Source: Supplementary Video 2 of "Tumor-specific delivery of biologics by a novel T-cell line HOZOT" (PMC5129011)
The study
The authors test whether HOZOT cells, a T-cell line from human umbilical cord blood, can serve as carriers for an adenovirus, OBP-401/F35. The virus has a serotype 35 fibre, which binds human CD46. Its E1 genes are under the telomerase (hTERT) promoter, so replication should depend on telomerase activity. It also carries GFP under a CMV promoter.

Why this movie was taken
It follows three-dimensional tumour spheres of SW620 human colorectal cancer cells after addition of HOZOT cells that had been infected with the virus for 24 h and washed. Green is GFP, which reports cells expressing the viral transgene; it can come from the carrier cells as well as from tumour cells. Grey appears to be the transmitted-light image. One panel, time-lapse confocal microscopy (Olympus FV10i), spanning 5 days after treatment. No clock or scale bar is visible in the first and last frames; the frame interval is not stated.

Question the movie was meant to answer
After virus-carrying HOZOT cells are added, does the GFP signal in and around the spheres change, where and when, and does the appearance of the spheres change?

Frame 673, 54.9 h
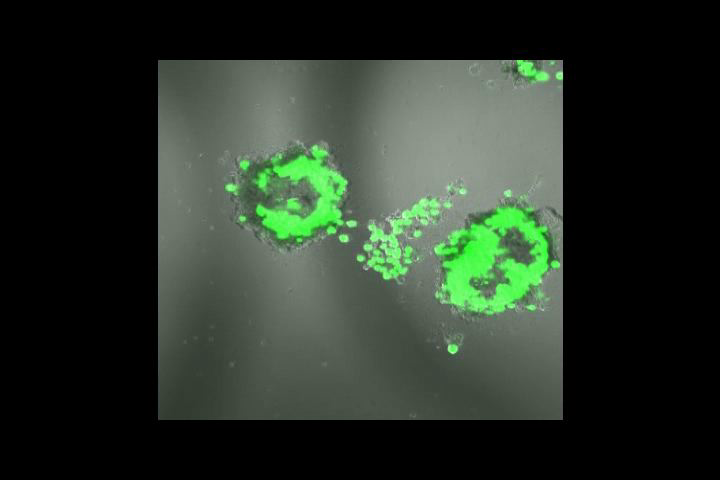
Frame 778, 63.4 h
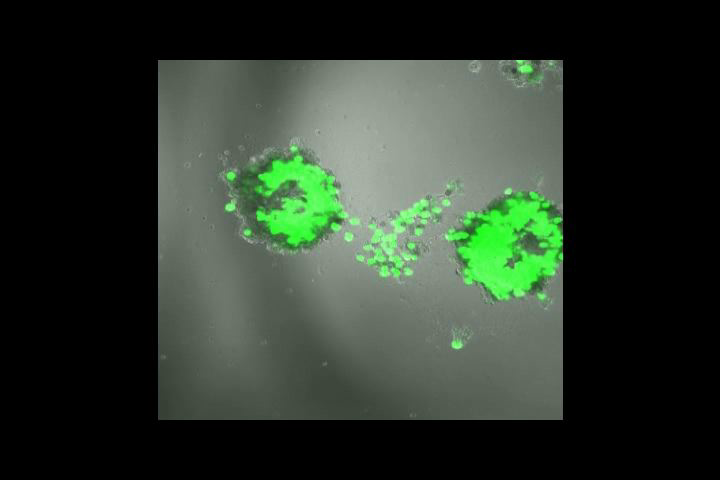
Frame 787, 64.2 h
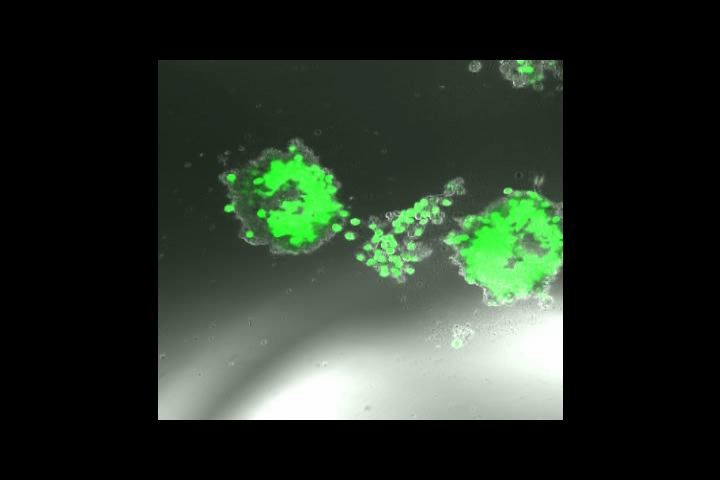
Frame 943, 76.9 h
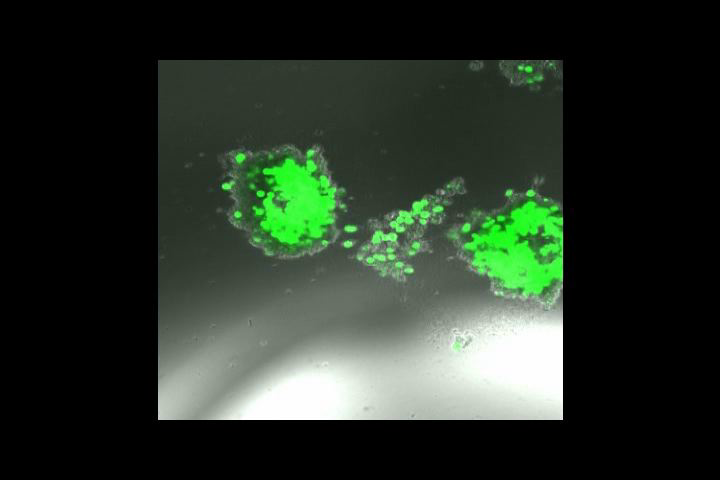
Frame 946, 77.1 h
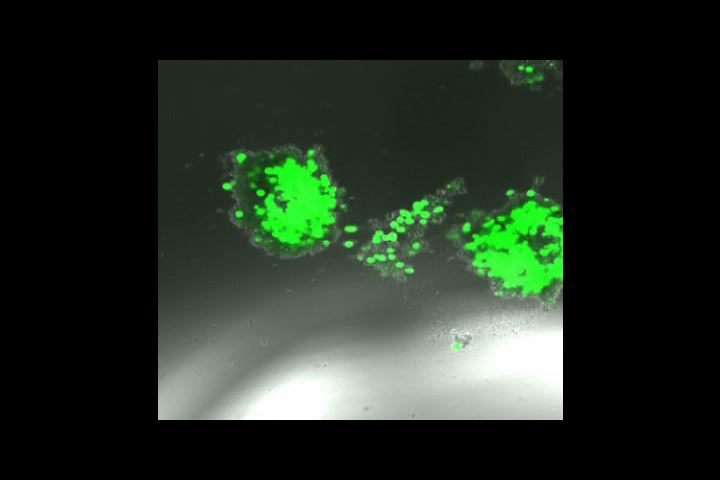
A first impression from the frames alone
GFP layout turns inside out: positive rim and negative centre become positive centre and GFP-poor rim. Seen: at 17-24 h GFP lines the free edges while sheet interior and cores are mostly negative. From about 58-68 h GFP fills much of the middle and a GFP-poor, ragged fringe lies outside it, and this lasts to the end. The notes explain core filling by infolding and describe the fringe separately, but not that the order is reversed. Inference: rim cells may be drawn over and inward as the sheet contracts; infected cells may sort away from less infected cells through altered adhesion; or the first-infected outermost cells may have died and lost GFP while virus moved inward. These differ greatly for tumour penetration: the carrier's virus would reach the core by tissue rearrangement in the first two, by spread in the third.

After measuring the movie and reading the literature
Virus glow moves from colony rim to centre
In two tumour-cell colonies treated with virus-carrying T cells, the green infection signal starts mainly at the edge and ends mainly in the middle: in the colony measured in detail the sheet first draws together, then the middle turns green faster than visible tissue movement can explain, while an uneven, partly non-green fringe remains outside.

Several tests the explanation needs cannot be run: no z-stack, death dye, replication-defective control or contraction inhibitor exists here. Depth, second-round infection and mechanism are therefore untested.

The reversal is real in the plane shown. In the lone colony, rim exceeds centre at 20 h and centre exceeds the outer band at 70 h at 21 of 21 angles. The outermost fifth goes from 22% to 2% green by 72 h, the inner part from 8% to 98%. The paired colony ends alike, but its measurement is weaker. Jumps in the transmitted light do not change the green pattern. The fringe is patchier than the first reader said: 4 of 21 angles stay at least half green at 45-60 px.

The three proposed causes look more like stages. From 30 to 45 h the sheet retracts. Points carried from 67 px by the measured flow reach 47-48 px at 44 h, in agreement with the observed green band. During the same period new patches become green just inside the rim (29 at 32-38 h; seen), and green area rises from 2219 to 5408 px, so gathering alone is not enough. Second-round infection is an inference from the delay.

From 44 to 66 h the inner border closes from 20.7 to 3.8 px, while flow predicts 18.4 px; it lies more than 5 px further in than predicted at 20 of 21 angles. This argues against in-plane movement as the late cause. Against a simple reading as spread: few isolated new foci appear in the core after 44 h, and cells rolling over or under the core would give the same picture. Saturated green prevents following cells within the mass.

Of two outer green balls followed closely, one lost its green within about an hour and left a remnant, and one remained green outside to about 61 h. Automatic tracks were mostly too short to decide. First-infected cells were thus neither all lost nor all drawn in; the proportions are unknown.

Video 1 does not show the reversal, but may end too early. The paper reports peripheral GFP and later cell death, and Fig. 5a shows partial filling, without measuring order. Reovirus is already known to move from rim to centre with shedding of dead cells, and an adenovirus stayed at the rim of KP4 spheroids. This is a new case of a known kind; the added part is the order of retraction before filling, in one colony measured in detail.

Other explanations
(a) Rearrangement alone: explains the rim's approach at 30-45 h; flow in this plane fails to explain late filling at 20 of 21 angles. About 5%, not counting vertical movement. (b) Rim death plus inward spread without rearrangement: fails against measured contraction. About 7%. (c) Adhesion sorting: no exchange seen, but individual cells in the mass cannot be followed; about 5%, untested. (d) Vertical folding or projection: green cells rolling over or under the core would fill it without in-plane flow. It concerns how the last stage is read rather than the reversal itself; about 35% that it accounts for much of the filling, and nothing here excludes it. (e) Carrier cells in the fringe: Video 1 has a bright shell, probably carriers, outside its green ring; few are seen near the colonies in Video 2, but they are not labelled, so a share is possible. (f) Splice or lamp artefact: rejected.

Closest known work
Nearest, PMC5732240 (opened, passages): reovirus in U-118 glioma spheroids; rim at 2 days, centre by 6 days with the baculovirus complex, and shrinkage by detachment of dead cells. Same: rim-to-centre progress and shedding. What is left as new: a live record in adenovirus-treated SW620 colonies in which retraction comes first and in-plane flow then fails to explain the filling. PMC13194710 (opened, passages): HAdV5-GFP stays at the rim of KP4 spheroids; opposite outcome, and it warns that z-stacks misassign depth. PMC7378855 (opened, passages): OBP-401 with paclitaxel, deeper penetration into nodules; no reversal in passages read. PMC7337297 (opened, no search term matched): VSV in spheroids, abstract only. PMC10165398 (not opened, abstract): rounding on detachment.

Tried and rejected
Texture segmentations failed or were loose (the a check radial table is invalid and unused). Automatic linking of small green blobs: of 10 forward tracks, 4 merged into larger green, 3 ended in low signal (36-42) and 3 ended otherwise, most within 0-4 h and one after about 7.5 h; low-signal endings fit either loss of GFP or loss of the track. Backward linking of fringe balls from 54.9 h reached only 49-51 h, so the origin of fringe cells is not established. Newly-positive patch count falls to 3-13 per 6 h after 44 h, mostly at 38-65 px and not in the core: this does not support isolated new foci in the core; it is insensitive to growth touching existing green. Its 74-80 h value coincides with a colony shift. Corrected from the first draft: I had called some rounded cells 'never seen green' without a count; one such grey ball later turned green.

